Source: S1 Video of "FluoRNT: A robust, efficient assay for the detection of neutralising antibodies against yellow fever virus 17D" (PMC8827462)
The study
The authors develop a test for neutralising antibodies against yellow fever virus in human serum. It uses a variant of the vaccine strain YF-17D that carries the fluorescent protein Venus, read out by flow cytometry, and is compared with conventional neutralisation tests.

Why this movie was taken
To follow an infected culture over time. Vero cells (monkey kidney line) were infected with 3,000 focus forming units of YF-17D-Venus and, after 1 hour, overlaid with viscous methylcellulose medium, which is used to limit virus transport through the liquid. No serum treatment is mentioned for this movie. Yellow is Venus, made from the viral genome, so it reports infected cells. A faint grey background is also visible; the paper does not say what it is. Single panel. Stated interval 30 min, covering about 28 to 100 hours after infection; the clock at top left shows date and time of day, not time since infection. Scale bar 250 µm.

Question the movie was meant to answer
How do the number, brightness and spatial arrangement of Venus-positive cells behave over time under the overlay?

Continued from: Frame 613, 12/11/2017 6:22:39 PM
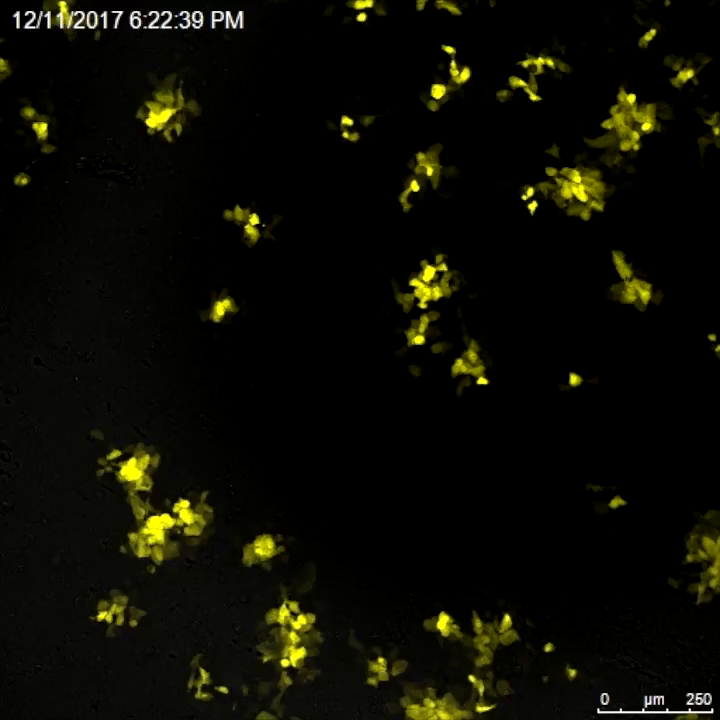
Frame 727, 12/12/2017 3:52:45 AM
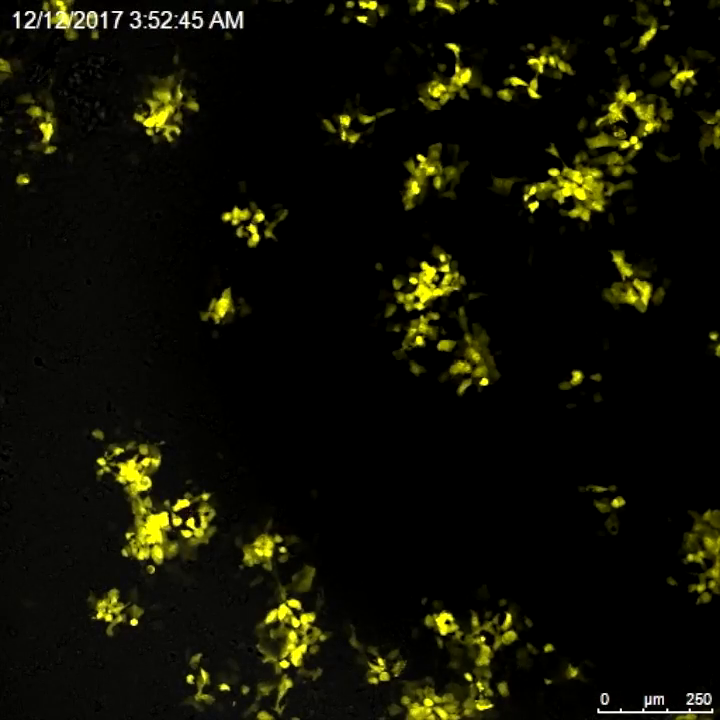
Infection is still spreading outward while the oldest parts of some foci begin to break down, at about 88 hours. Around the upper-right, central and bottom groups, dim outer cells fill with Venus and fainter ones appear beyond them, so the two upper-right foci now join and the central ones nearly do. The faint cell above the bottom-left cluster brightens clearly, as do companions of the lower-right patch and of the speckled cell, confirming them as infected and removing my doubt about lower-right recruitment. The large central gap remains almost entirely negative, so spread is still short-range.

Within the uppermost right focus Venus fades gradually from about 7 PM, a speckled remnant appears, and around midnight the rest is lost within about two hours, leaving a dark hole some 50 µm wide. In the lower-left focus a similar gap opens faster, between about 12:30 and 1:30 AM, and one bright cell in the bottom group comes to surround a dark centre. Many cells become compact and separate. This is probably cytopathic effect, an incipient plaque in which founders lyse, detach or lose Venus, though retraction of neighbours could also open gaps.

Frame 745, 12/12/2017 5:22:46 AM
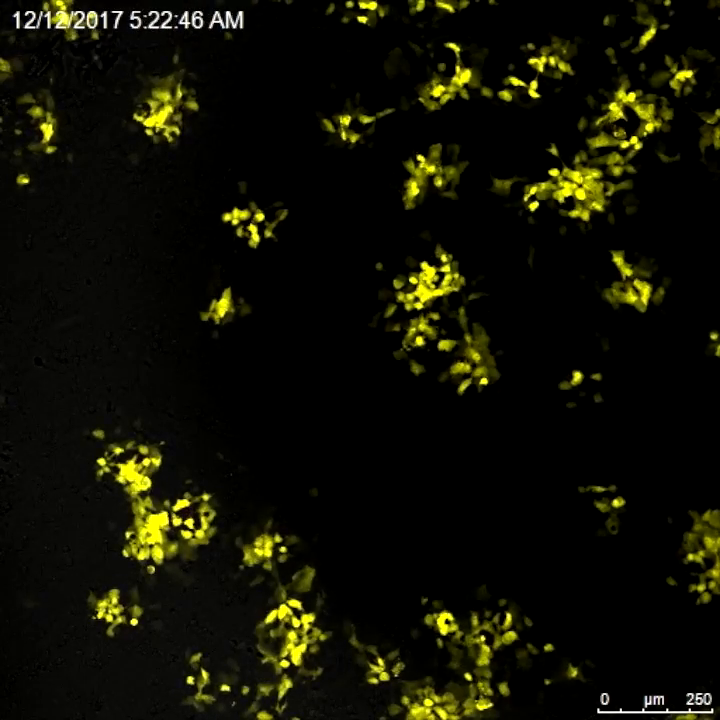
The infection is probably still creeping outward cell by cell, but in this hour and a half, to about 89.5 hours, the foci barely change. A few very faint, cell-shaped Venus signals become slightly easier to see beside the top group and above and left of the central focus. Traces already lay at some of these sites, so they are more likely recently infected cells crossing detection than new entries within the interval. A lone spot in the large central gap also brightens, although the background around it has not risen. It lies about 120 µm from the nearest focus, so occasional virus may travel beyond adjacent cells despite the overlay, unless an undetected intermediate or a migrating cell explains it.

The hole in the uppermost right focus stays open without clear widening and keeps its speckled remnant, so it is a lasting loss of Venus-positive cell area rather than a brief contraction. In the bottom group, the bright compact cell with a dark centre is unchanged; the centre could be a vacuole in an injured cell or several small cells around a gap. Most other founders remain bright and in place, so breakdown is still local.

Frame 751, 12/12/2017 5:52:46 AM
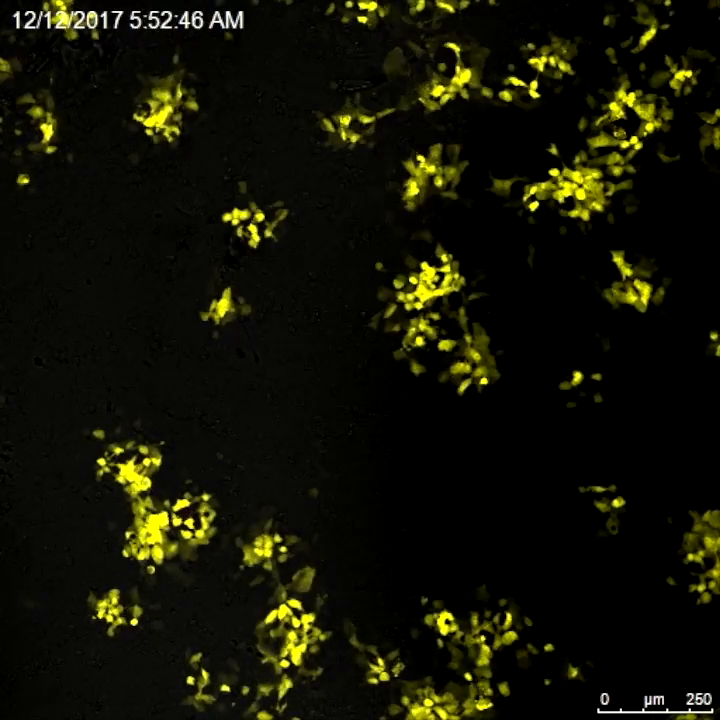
The foci do not measurably expand in this half hour, at about 90 hours: founders and their dimmer neighbours keep their places, shapes and relative brightness. Virus is probably still being made and released inside them, but a newly entered genome needs many hours to yield visible Venus.

The faint cells bordering the small upper-centre focus, the group to its right and the left edge of the central focus are easier to see. Background rises over this same region and traces already lay there, so I read them as weakly infected cells crossing detection, not new infections. That rise is also a useful test: in the part of the large gap it covers, no new cell-shaped signal emerges, which supports few cells there having made much Venus. The lone spot persists without clear brightening, so longer-range spread remains unproven.

The hole in the uppermost right focus and the dark-centred bright cell in the bottom group are unchanged, so local breakdown has not visibly advanced.

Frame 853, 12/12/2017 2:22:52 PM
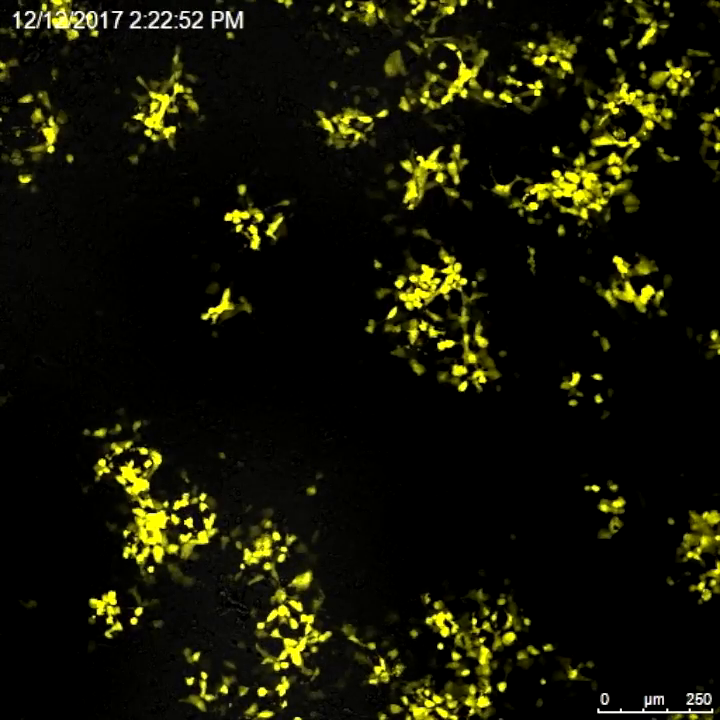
The oldest foci now show widespread cytopathic change while infection still creeps outward, at about 98.5 hours. Over these eight and a half hours, broad Venus-positive cells gradually draw into small, bright, separate bodies or thin spiky strands. This is clearest in the central and bottom groups, the upper-left focus and the isolated cell left of centre; the large flat cell above the bottom-left cluster also shrinks. Contraction concentrates Venus, so brightening there need not mean new synthesis. Viral stress on the ER and failing adhesion are probable causes. Gaps multiply inside foci, but most cells remain attached and keep Venus, so this is not yet a cleared plaque.

At the edges, dim cells fill in above the lower-left focus and around the central one. The lone spot in the large gap brightens, as does a ragged cell between the central and right-hand foci, each roughly 100 µm from a focus. Occasional virus therefore probably travels beyond adjacent cells, though migration or undetected intermediates remain possible. Most of the gap stays negative.

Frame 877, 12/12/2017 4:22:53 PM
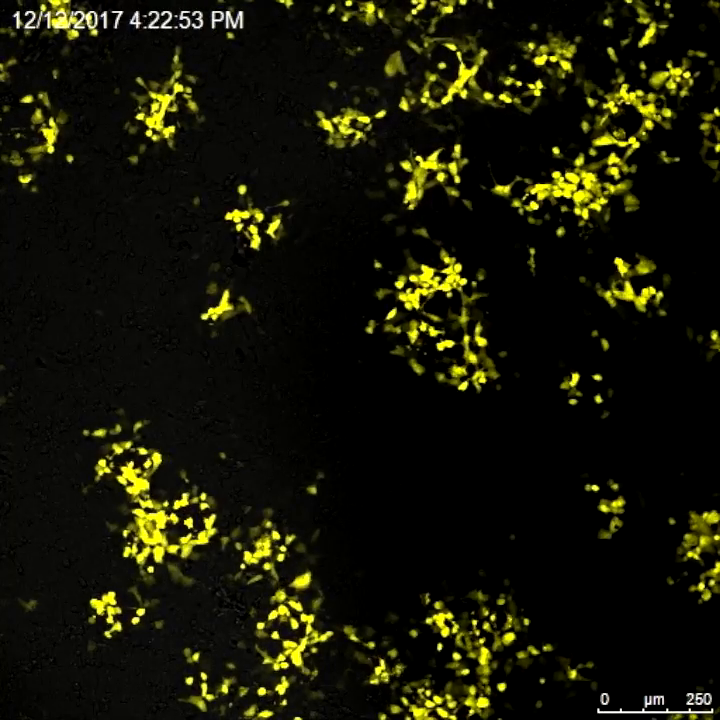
The foci have nearly stopped changing on this timescale: over two hours, to about 100.5 hours, founders, dimmer neighbours and internal gaps keep their places, and I see no convincing new infected cell. Virus is probably still being released, but a newly entered genome needs longer than this to yield visible Venus.

Background rises across the left half without revealing new Venus-positive cells, so the wide negative areas there probably hold few that are even weakly infected. Its fine grain may be the uninfected Vero sheet, though this is unconfirmed. The faint cell near the left edge gains little beyond that background, and the lone infected spot in the large gap persists without founding a cluster.

Injury continues slowly. In the packed core of the lower-left focus, one bright area gradually becomes a dimmer centre with a bright rim, perhaps a cell leaking Venus or thinning as its neighbours contract. Most damaged cells keep their Venus, so after about 100 hours the culture shows separate, partly merging foci, not cleared plaques.

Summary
YF-17D-Venus enters a Vero cell, translates and copies its RNA genome, and makes Venus along with viral proteins; released virions then infect other cells. At about 28 h, roughly two dozen scattered founder cells were barely detectable. Until about 53 h they mainly brightened in place and late starters appeared; from about 42 h faint companions arose beside a few cells, an ambiguous sign of spread. From about 54–57 h, dim neighbours rose around the upper-right and central founders, and by 68.5 h compact foci had bright founders surrounded by dimmer, probably second-round cells. By 78–88 h further cells filled in outside these and some foci merged. Dark holes opened inside the oldest foci at about 84–86 h. By 98–100 h many infected cells had contracted into small, bright bodies or strands, probably cytopathic injury, but most kept their Venus and stayed in place. Infection therefore advanced in slow rounds over many hours, while single cells rounded and re-spread within a few hours. Large areas stayed Venus-negative throughout.

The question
The movie answers it clearly in description, but only partly as a test of the overlay. Venus-positive cells rise from about two dozen (28 h) to several hundred (100.5 h), by rough estimate; clearly positive area grows from a trace to about 2% of the field at 61 h and 11% at 98.5 h, then stays level for the last two hours. Brightness first rises within founders (28–43.5 h and beyond), then in successive neighbours; late contraction makes brightness a poor measure of synthesis. Spatially, scattered single cells become compact foci (68.5 h) that enlarge and partly join (88 and 100.5 h) while the large central gap remains almost empty, apart from rare cells about 100 µm from a focus. This fits short-range spread under methylcellulose. Without an uncovered culture, the movie cannot show that the overlay causes it. Faint cells are hidden where the background is black and emerge abruptly where it rises, as at 61.5 h, so the first appearance of a neighbour is a latest possible date for its infection.

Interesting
1. Founders differ greatly in onward spread. Some upper-right founders seed large foci, whereas the isolated lower-right ones gain only a few neighbours by 100 h. Start time, virus yield or local cell density could explain this. The difference is clear, its cause unknown. Lineage tracking with a nuclear marker, plus virus yield from single cells, would test it.

2. Some infected cells round up, form two bodies and re-spread within a few hours, from about 33 h to the low fifties, while still making Venus. They may divide, adding positive cells without transmission. I am fairly sure of re-spreading, less of division. A histone reporter and a cell-cycle block would separate division from infection.

3. Foci develop internal holes while most damaged cells retain Venus. In two foci, areas that had been Venus-positive went dark, so death, detachment, retraction or Venus loss made those gaps; other gaps may hold cells that never became infected. The holes are certain, their origin is not. A membrane-integrity dye, a label for all cells and staining for viral antigen would distinguish these.

